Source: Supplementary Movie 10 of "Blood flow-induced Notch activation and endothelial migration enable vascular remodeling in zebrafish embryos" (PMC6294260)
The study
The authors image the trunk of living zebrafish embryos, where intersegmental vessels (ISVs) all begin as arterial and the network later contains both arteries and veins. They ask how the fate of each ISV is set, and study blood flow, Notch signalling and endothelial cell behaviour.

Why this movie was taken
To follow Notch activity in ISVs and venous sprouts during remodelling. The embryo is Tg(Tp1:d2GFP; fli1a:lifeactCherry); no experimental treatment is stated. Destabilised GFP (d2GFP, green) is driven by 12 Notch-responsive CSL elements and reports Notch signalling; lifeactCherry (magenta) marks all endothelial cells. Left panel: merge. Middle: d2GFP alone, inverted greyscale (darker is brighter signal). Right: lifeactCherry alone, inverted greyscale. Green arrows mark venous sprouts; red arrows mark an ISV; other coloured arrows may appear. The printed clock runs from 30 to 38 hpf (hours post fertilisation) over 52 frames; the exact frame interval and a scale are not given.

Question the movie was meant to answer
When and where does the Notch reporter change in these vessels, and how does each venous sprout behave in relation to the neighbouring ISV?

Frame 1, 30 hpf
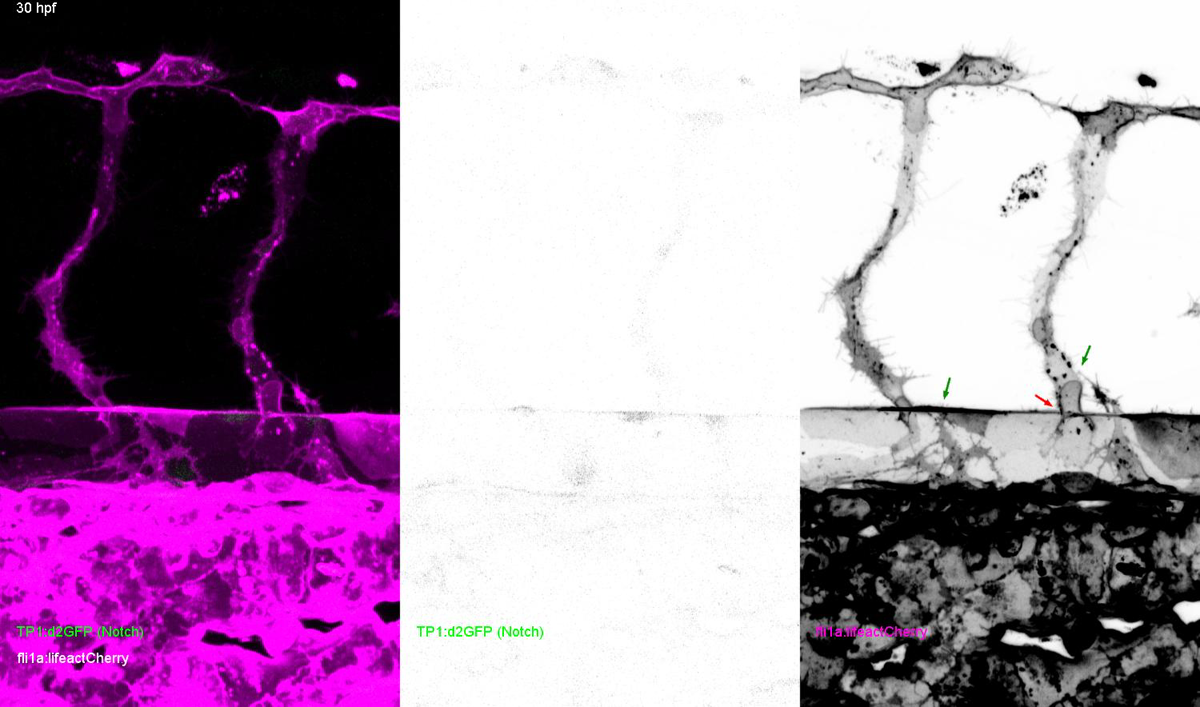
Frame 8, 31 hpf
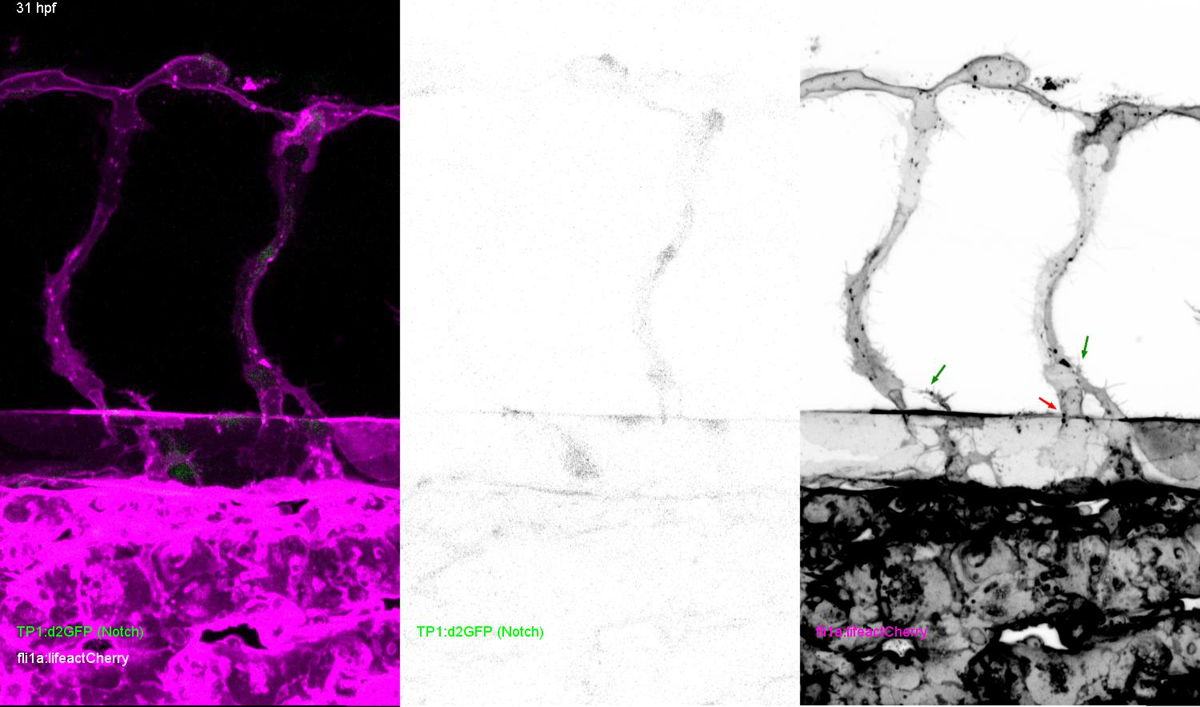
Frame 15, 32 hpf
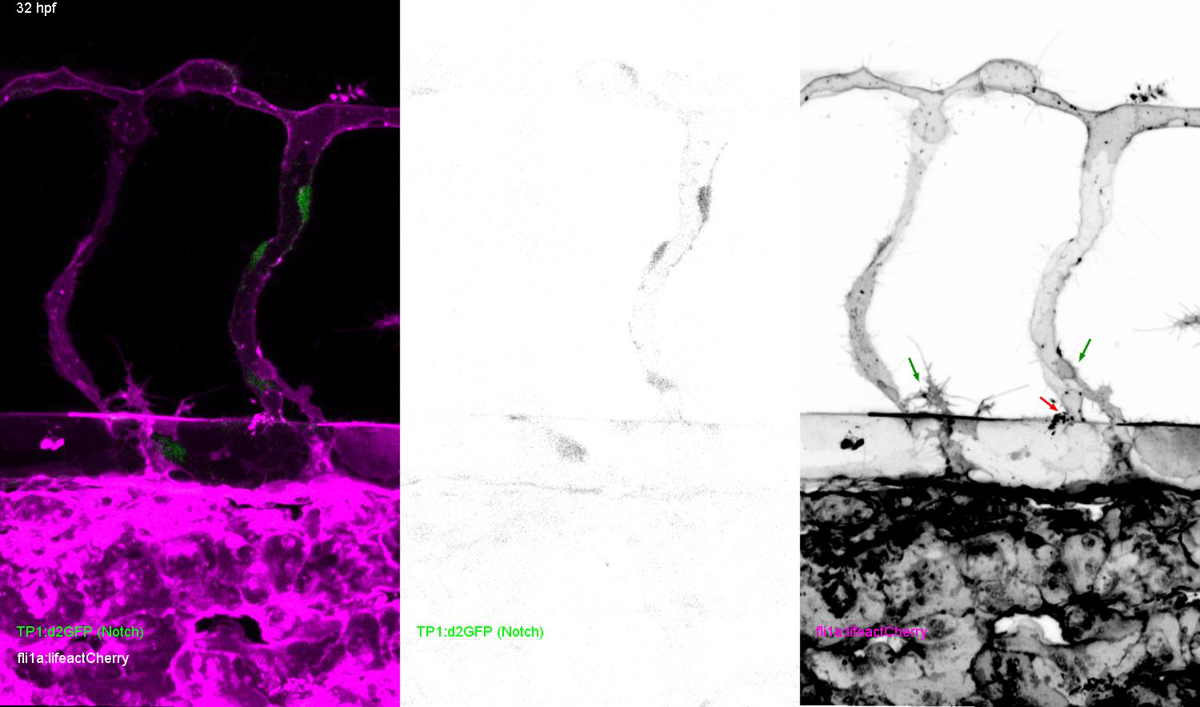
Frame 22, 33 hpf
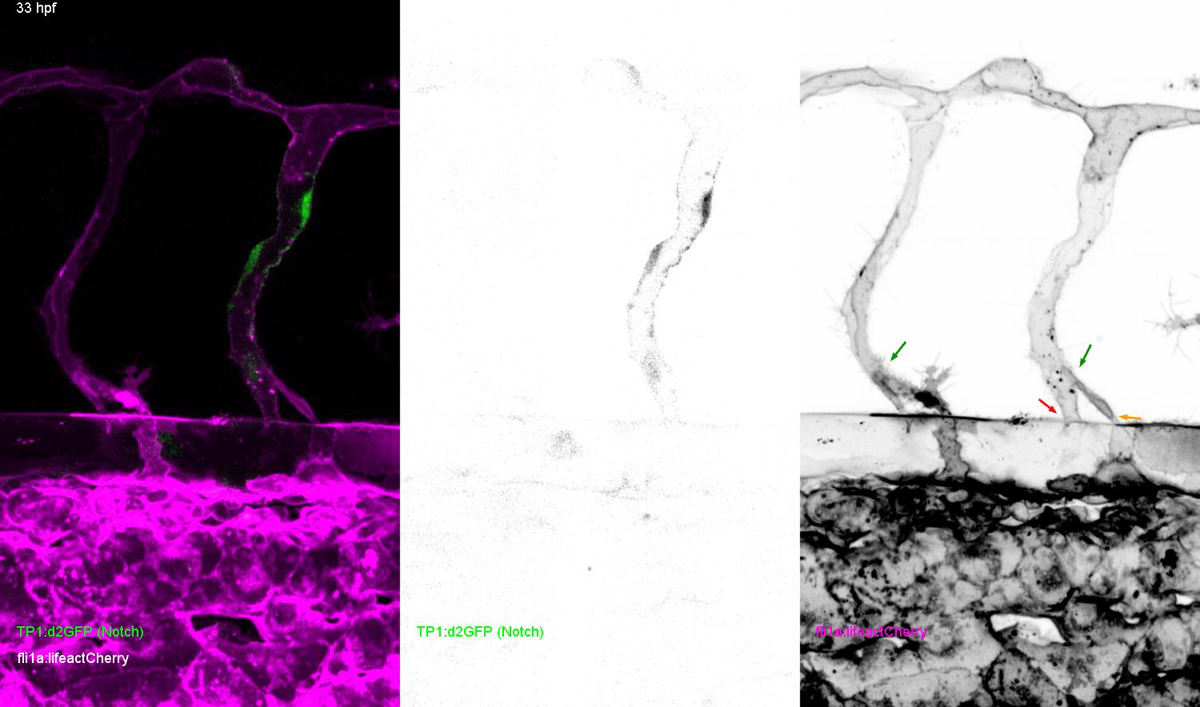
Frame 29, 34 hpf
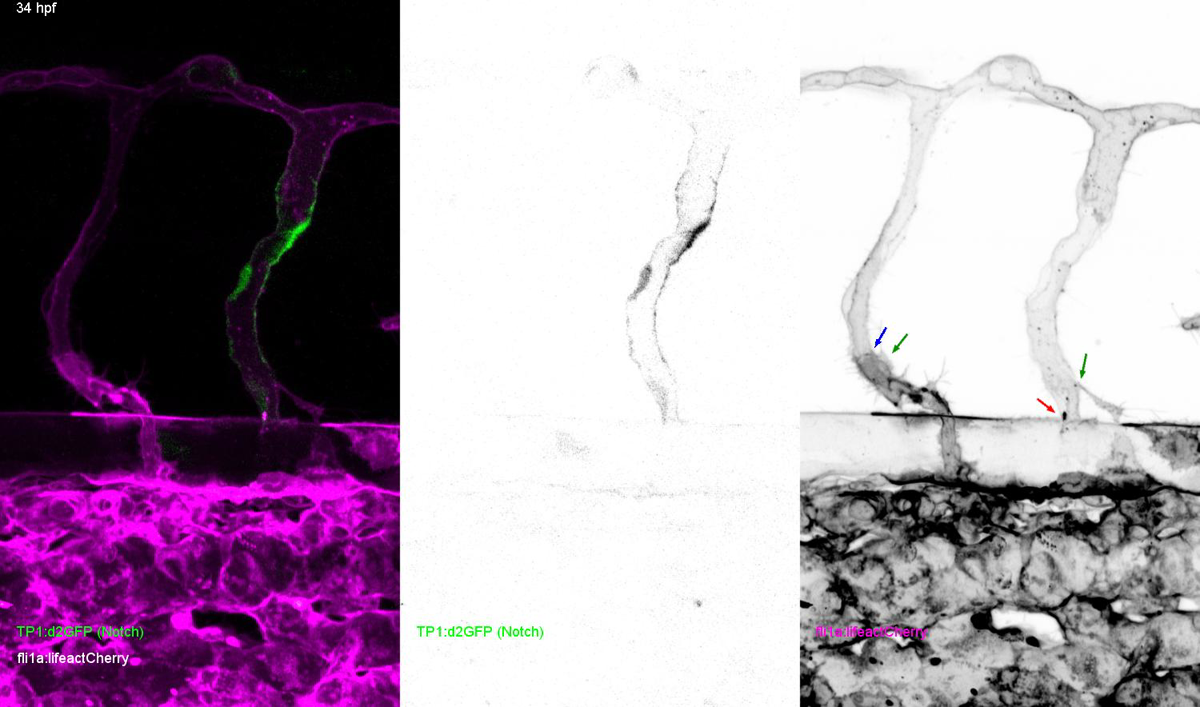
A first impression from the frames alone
The two ISV roots already differ before Notch signalling and sprout contact diverge. Seen: at 30 hpf the left ISV tapers to a narrow, solid-looking foot at the aortic roof, with only fine fibres below it. The right ISV meets the roof with a broad base containing pale, compartment-like spaces. The Tp1 reporter is near background in both ISVs, and the left sprout is still at aortic level. Inference: the left root may already be a weak, poorly lumenised inlet, so later root loss and venous takeover could follow an existing difference in root calibre and flow. The usual reading, that the sprout or low Notch causes the disconnection, would then be incomplete. With one pair of vessels this is only a hypothesis.

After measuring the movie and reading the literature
Future vein's foot thins before sprout contact
In one pair of vessels, the one that will become a vein already has a thinning attachment to the aorta before its venous sprout touches it, but the Notch reporter and sprout contact also differ between the two by then, and a 2019 study had shown in many vessels that fate differences are visible this early.

Do the two intersegmental vessels differ at their aortic roots before Notch activity or sprout contact differ? One pair of vessels can be examined, so no rule about fate can be tested here.

Part of the observation holds. The foot of the left vessel, which becomes a vein, shrinks from 21 to 12 pixels over the first nine frames, while the right foot stays at 22-25; the trend survives four ways of setting the edge, one corrected for fading. At the start the difference is small. The narrowing is confined to the foot, and tilt would hide rather than create it. The left sprout joins only at frame 11, so thinning precedes its contact.

The rest of the framing fails. The Notch reporter has already diverged: the right vessel is well above a shifted-mask background in frame 1, three times the left, and about seven times by frame 8. The right sprout already touches its vessel by a thin process in frames 1-2 and more firmly from frame 3. Whether the left foot is solid is unsettled. It has edges, a paler centre and a closed outline that lengthens upward, but its centre is denser than the right's, and an actin label in projection cannot show a lumen.

The other movies give no clean repeat (0 of 5). In Movie 9 a future artery also has a tapered foot, which counts against a rule. The veins in Movies 1, 9 and 11 seem joined to venous cells from the start.

The source paper neither measures nor mentions the early root. It ties fate to sprout timing and flow-induced Notch. In the review file the authors place pruning after flow begins and say the pruned segment is a single cell that leaves the aorta.

The wider idea is in print. Geudens and colleagues showed in 2019 that future veins and arteries differ before sprout connection in cell movement and polarity, that most future veins have a single-cell base at connection, and that Notch is usually on before contact in reporter-positive future arteries. Some roots regress without sprouts. Perfusion was similar in both classes beforehand, which counts against calibre and flow as the cause.

My reading, inferred and about 60% likely, is that this movie shows one example of that pre-pattern: a low-Notch vessel loosening from the aorta before its sprout arrives. For this one vessel it argues against contact as the trigger of thinning. It does not argue against Notch, since low reporter signal accompanies the thinning. Cause is untested.

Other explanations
(a) Root calibre and inlet flow set fate (first reader's inference): about 10%. For: calibre differs early and the left centre is denser. Against: reporter already differs 3-7x; Movie 9 counter-example, 1 of 1; Geudens et al.: bead perfusion 1 h before connection in 2/11 future arteries and 6/23 future veins, and no red cells passing in 7 future arteries or 11 future veins. Flow was not testable here.
(b) Ordinary variation in root shape unrelated to fate: about 20%. For: n = 1 pair, Movie 9, small difference at frame 1. Against: progressive thinning in the vessel that later loses its root.
(c) Viewing angle, fading or projection alone: about 4%. Against: tilt works the other way and brightness-relative width gives the same fall.
(d) The approaching left sprout thins the foot at a distance: about 6%, not excluded. Against: thinning is under way with the sprout 27-34 px short, and 38.2% of ISVs show root regression behaviour in ccbe1 morphants that lack sprouts.

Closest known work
PMC6737902 (Geudens et al. 2019; opened) is nearest. Same: future veins and arteries differ before sprout connection in cell polarity and movement; bases differ (single vs multicellular, 40 future veins and 12 future arteries) at connection; in 86.4% of tp1-positive future arteries (n = 22) Notch is on before connection; roots thin to a membrane, collapse or detach without sprouts. It argues against the source paper's model. Different: the passages I read give no root width over time in normal embryos. Left as new: only that width trace, for 1 vessel.
PMC6294260 (source; opened): same embryo, not reported.
PMC8205915 (opened): cites the pre-pattern, no root measurement seen.
PMC8977097: search listing only, not opened.

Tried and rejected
The perpendicular-width script failed for the right root (merged with sprout and arrow edges) and for the first left sample (ran along the roof); not used except for tilt and the second left sample (18 to 14 px). Late right widths in a check shrink because the label fades below threshold; a check used relative thresholds instead. Gap calls at threshold 25 join through haze on the left; threshold 80 breaks dim vessels. GFP gain view was blank because the panel is inverted. A test of width against fate across Movies 9 and 11 was dropped: veins already joined at frame 1, and scale and brightness differ. My first claim that the left foot shows the same pale centre as the right was too strong; a check shows it is denser.

